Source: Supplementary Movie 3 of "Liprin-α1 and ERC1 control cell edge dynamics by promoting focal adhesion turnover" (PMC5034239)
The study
The authors use protein silencing and truncated forms of liprin-α1 to test what liprin-α1 and its partner ERC1 do in cell migration, at the cell edge and at focal adhesions (integrin-based attachments to the matrix).

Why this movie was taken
It is one of four matching movies of MDA-231 human breast cancer cells plated on fibronectin, each expressing a different green construct: GFP alone, full-length GFP-Liprin-α1, GFP-Liprin-N or GFP-Liprin-ΔN. This one is GFP-Liprin-N, the amino-terminal fragment (residues 1–344). Green is the GFP-tagged fragment; red is mCherry-Zyxin, a focal adhesion marker. Single merged panel, live laser scanning confocal, 63x objective, starting 48 h after transfection. Acquisition is stated as one frame per minute for 60 min, but this file has only about 15 frames and no clock, so the interval between frames here is unsure. Scale bar 10 µm.

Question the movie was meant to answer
How do the zyxin-marked focal adhesions behave over time in a cell expressing this fragment, and where is the fragment in the cell?

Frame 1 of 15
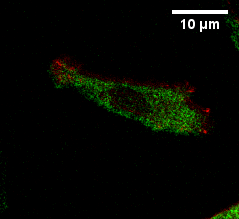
This breast cancer cell is elongated and holds the fibronectin through a few small adhesions concentrated at its two ends. In migrating cells generally, integrins bind fibronectin and recruit talin, paxillin and vinculin. Zyxin arrives as actomyosin tension matures the adhesion, so mCherry-Zyxin marks load-bearing sites rather than the earliest contacts. Movement needs adhesions to form under the protruding edge and disassemble behind it. Liprin-α1 and ERC1 are known from other work to gather near the leading edge and promote this turnover. Liprin-N keeps only the amino-terminal region, which drives liprin-α self-association; ERC1 binds a more central stretch (PMC8044993, PMC6753080) that may lie largely outside residues 1–344. The fragment might therefore interfere mainly by pairing with endogenous liprin-α1; the movie can test whether adhesions persist or turn over in its presence.

Now zyxin forms compact plaques at the corners of the broad end, with the membrane between two of them curving inward, as expected of an edge pulled between anchors. The upper corner carries a bar-like plaque with a fainter spike above it. More zyxin clusters at the narrow end. Liprin-N fills the cytoplasm diffusely, is sparse over the probable nucleus, and shows no clear enrichment at the plaques. The zyxin rim along the upper flank is mostly channel misregistration: both edges of this cell, and a neighbour's edge, are displaced the same way by about 1 µm, so fine overlap in the merged image cannot be read directly. One frame cannot reveal which end leads.

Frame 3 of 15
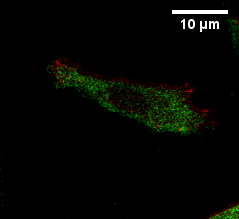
The broad end is remodelling its attachments selectively: one corner adhesion has lost its zyxin while the bar-like upper plaque holds and the middle one keeps its place but dims. The lost plaque was compact at first, weakened by the next frame, and is now gone. A thin, faintly zyxin-positive protrusion reaches roughly 1 µm past that corner. The cell probably extended fresh membrane there as the old contact came apart. Zyxin is among the first components to leave when actomyosin tension falls (PMC3767655), however, so integrins could remain bound at that site. A focus shift is less likely, because the upper plaque stays sharp.

The two surviving plaques still flank the inward-curved edge, so they probably still bear load, and the cell body has barely advanced. So Liprin-N has not frozen every adhesion, though this cell alone cannot show its effect on turnover. The fragment remains diffuse and scarce in the new protrusion, perhaps simply because so little cytoplasm fits there. A small zyxin spot near the lower flank seems to coincide with brighter Liprin-N, but once the roughly 1 µm channel offset is allowed for, it sits near the cell edge, away from that patch, so the overlap is not recruitment.

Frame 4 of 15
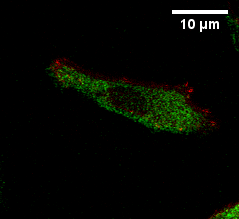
The cell is now building an adhesion under its newly extended membrane: zyxin, only a faint haze in the protrusion one frame ago, has condensed into a distinct spot near its tip. This fits a young contact starting to bear actomyosin tension and recruiting zyxin. The spot lies about 2 µm from the lost corner plaque, so this is probably new attachment rather than zyxin returning to integrins that stayed bound at the old site.

The upper corner is changing too: its bar-like plaque is shorter and less solid, the spike above it is brighter, and a faint zyxin cluster appears just inside the bar, perhaps another young contact. The middle plaque dims slightly, though it stays in place. Load may be shifting between anchors, but changes this small could be noise. The cell body and narrow end have not advanced, so this is local remodelling, not yet migration.

Liprin-N shows no visible build-up at the new spot, nor any convincing recruitment at the lower-flank zyxin spot, which persists.

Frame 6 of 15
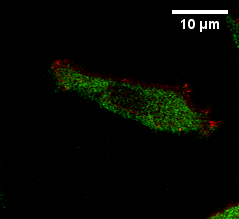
The cell is reinforcing its new attachment: the zyxin spot near the protrusion's tip enlarged and brightened by the next frame, then gained a little more while holding its place. A contact that gains zyxin without sliding is probably maturing under actomyosin pull against firmly bound integrins. The neighbouring middle plaque has shrunk to a weaker spot, supporting the earlier idea that load is shifting outward. At the upper corner the bar-like plaque is thinning to a short line while the spike above it grows denser. Below the tip, the membrane has spread slightly and carries fainter zyxin, perhaps another young contact.

The narrow end is becoming blunter: its faint outer fringe of Liprin-N has drawn in by roughly 1 µm while the zyxin-marked edge hardly moves. Zyxin persists at its upper corner and now also marks the lower one. That could be the start of retraction against retained anchors, but the cell body has not advanced.

A little Liprin-N now enters the protrusion, reaching the strengthening adhesion at less than half its cell-body level, so it is present there without being concentrated.

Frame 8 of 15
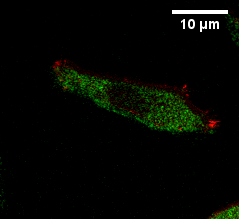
The cell is concentrating its hold at the broad end on one strengthening adhesion while the older contacts beside it lose zyxin. The tip contact has grown over two successive frames from small spots into a dense, outward-pointing plaque about 1.6 µm long. Because it stays in place, it is probably maturing against firmly bound integrins, with tension drawing in more zyxin. The middle plaque is now barely above the surrounding zyxin haze.

The upper corner is exchanging contacts: its original bar-like plaque has all but lost its zyxin, while the faint cluster just inside it condenses into a compact spot and the spike above stays bright. The separate spot about 1 µm inside the bar, seen faintly earlier, suggests a new contact forming beside a dissolving one, so not every contact near the tip is weakening. The faint zyxin below the tip gathered briefly, then thinned, so the young contact suggested there did not mature.

At the narrow end, zyxin is more compact at the upper corner and persists at the lower one; both anchors hold, and the cell body has not advanced. Adhesions therefore still assemble and lose zyxin with Liprin-N present. The fragment remains diffuse, without enrichment in the tip plaque.

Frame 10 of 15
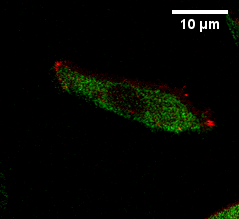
The cell has stopped extending at the broad end and is probably drawing its edge inward against the adhesions it has kept. The tip plaque loses its outward point first, then stays dense while its outer end lies about 0.7 µm farther back and its inner end barely shifts. Distal zyxin loss with slight inward sliding would fit actomyosin pulling on an attachment that is remodelling at its outer edge. Liprin-N-filled cytoplasm has also withdrawn a little from beneath the tip.

At the upper corner, the spike collapses to a thin streak while the newer inner contact strengthens further in place, as an adhesion taking up load would. The middle site all but disappears, then regains a faint zyxin streak. Together these qualify the earlier load-shift idea: contacts around the tip are being exchanged, not uniformly lost. At the narrow end, the upper anchor grows denser in place and zyxin at the lower corner also strengthens, so the cell is tightening its hold there without translocating.

Liprin-N still shows no enrichment in the tip plaque and no convincing recruitment elsewhere.

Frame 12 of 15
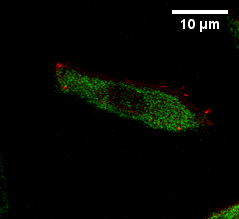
The cell is dismantling its strongest broad-end anchor while rebuilding an older one beside it. The tip plaque is still large but looser one frame earlier, then collapses to thin zyxin streaks; meanwhile the middle site gains a spot that becomes a bright, outward-pointing plaque. Because that neighbour sharpens, focus loss is an unlikely cause. Load has probably passed back to the middle site, so the earlier shift toward the tip was temporary. The streaks still reach nearly as far out, so the tip has shed zyxin without fully retracting, and integrins may remain bound there.

A new zyxin streak also forms along the upper flank, while the compact upper contact stays put. The tip contact has gone from first spot to near-loss of zyxin in about eight frames, so zyxin can both load and leave a contact with Liprin-N present, although this alone does not show that the adhesion came apart. The narrow end's upper anchor moves inward only about 0.3–0.5 µm, too little to call retraction. Liprin-N remains diffuse, unenriched at either the dissolving or the rebuilding plaque.

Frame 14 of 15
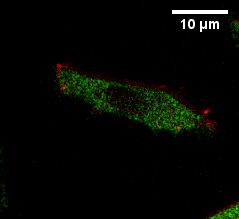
The cell is pushing out again at the tip and rebuilding the contact there, while giving up the upper one. Zyxin gathers into a spot by the next frame where only streaks remained, then forms a short streak in place as hazy zyxin and a little Liprin-N spread about 1 µm farther out. Zyxin's return to the same site suggests some integrins stayed engaged and tension recovered.

The compact upper contact is a better candidate for turnover: it built up beside the original plaque, and now dims and nearly vanishes, about ten frames after its first faint cluster. The middle plaque meanwhile loses its outward point but gains zyxin in the first of these two frames and then holds. The tip and middle sites therefore strengthen together here, so load is probably shared and the two do not strictly trade.

The cell also pushes out a small, faintly zyxin-positive bulge from the lower flank beside the nucleus, so protrusion is not confined to one end. The narrow-end anchors hold, and the cell body has not translocated. Liprin-N remains diffuse, without enrichment at the rebuilt tip contact.

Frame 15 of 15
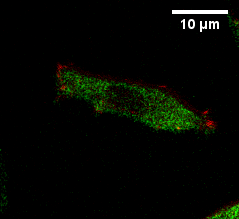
The cell is swinging its hold at the broad end back to the tip. Zyxin there thickens from a short streak into a dense plaque at the same site, while the middle plaque beside it thins and dims. This is the second time the tip has gained as the middle faded, so actomyosin load probably passes between neighbouring anchors, even though both were strengthening just before. The upper corner has now lost its last visible zyxin, spike and inner contact alike, and the edge there has drawn in, making it the clearest disassembly in the movie, although bound integrins could remain unseen.

The upper-flank streak persists, and zyxin in the lower-flank bulge stays put and spreads, so that protrusion may have gained an attachment. At the narrow end, the upper anchor loosens and a thin zyxin-positive process projects from the lower corner, perhaps a retraction fibre or a small protrusion.

Adhesions therefore remodel with Liprin-N present, but the cell does not translocate. The fragment stays diffuse to the end; its apparent overlap with the lower-flank zyxin spot comes from the roughly 1 µm channel offset and is not recruitment. One cell cannot show whether Liprin-N alters turnover.

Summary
This breast cancer cell holds fibronectin through a few adhesions at its two ends and remodels them one by one. Integrins anchor the matrix, actomyosin pulls, and zyxin gathers where tension is probably high. If the 15 frames span 60 min, each step is about 4 min, but this is unsure.

At the broad end, one corner plaque lost its zyxin by frame 3. A new contact appeared about 2 µm away in the new protrusion (frame 4), grew dense (frame 8), thinned to streaks (frame 12) and recovered at the same site (frame 15). The middle contact faded as the tip strengthened, brightened as it thinned, then dimmed again. The upper corner exchanged contacts: its original plaque dissolved by frame 8 while a new one about 1 µm inside it condensed (frames 4–10), then vanished (frames 13–15), and the edge there smoothed, which supports true release. The narrow end became blunt, its zyxin-marked edge drawing in about 1 µm as zyxin condensed at its corners. The broad end reached about 2 µm outward (frames 7–8) but kept only about 1 µm, and the nucleus stayed put, so the cell did not translocate.

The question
The movie answers this partly. Zyxin-marked adhesions are dynamic in this cell: they assemble (frames 4–8), lose zyxin (frames 3, 8 and 12) and recover in place (frames 13–15). The inner upper contact is the best case of a whole cycle (frames 4–15), while the middle, lower-flank and narrow-end sites persist. Liprin-N is diffuse in the cytoplasm and sparse over the nucleus. The zyxin image is displaced by about 1 µm relative to Liprin-N; allowing for this, the fragment enters the tip region at less than half its cell-body level, is not enriched at the plaques, and does not gather at the lower-flank spot. In the matching full-length movie, by contrast, GFP-Liprin-α1 forms a band just behind the zyxin-marked edges. The amino-terminal fragment alone therefore seems insufficient for that placement. One cell and uncertain timing cannot show whether Liprin-N changes turnover.

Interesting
First, the tip and middle contacts mostly changed zyxin in opposite directions (tip up in frames 4–9, middle up in 10–12, tip up again in 15), though both rose in frame 13. They may share one actomyosin load. I am moderately sure of the pattern but not the cause. Traction force microscopy with zyxin imaging, or laser cutting of one contact's stress fibre, would test it.

Second, zyxin returned to the same tip site after near-loss (frames 12–15). Integrins may stay bound while zyxin follows tension: when contractility is blocked in other cells, zyxin leaves well before talin, paxillin or vinculin (PMC3767655). Zyxin alone could therefore overstate disassembly. I am fairly sure of the return, less of the reason, because a new adhesion could form there. Imaging tagged integrin or paxillin alongside zyxin, in TIRF, would distinguish these.

Third, a bulge arose from the lower flank beside the nucleus, with zyxin at its edge (frames 13–15), while the broad end was protruding again. Polarity may be weakly confined. My confidence is low, from one late event. Counting lateral protrusions across the four constructs, with a Rac activity sensor, would test it.

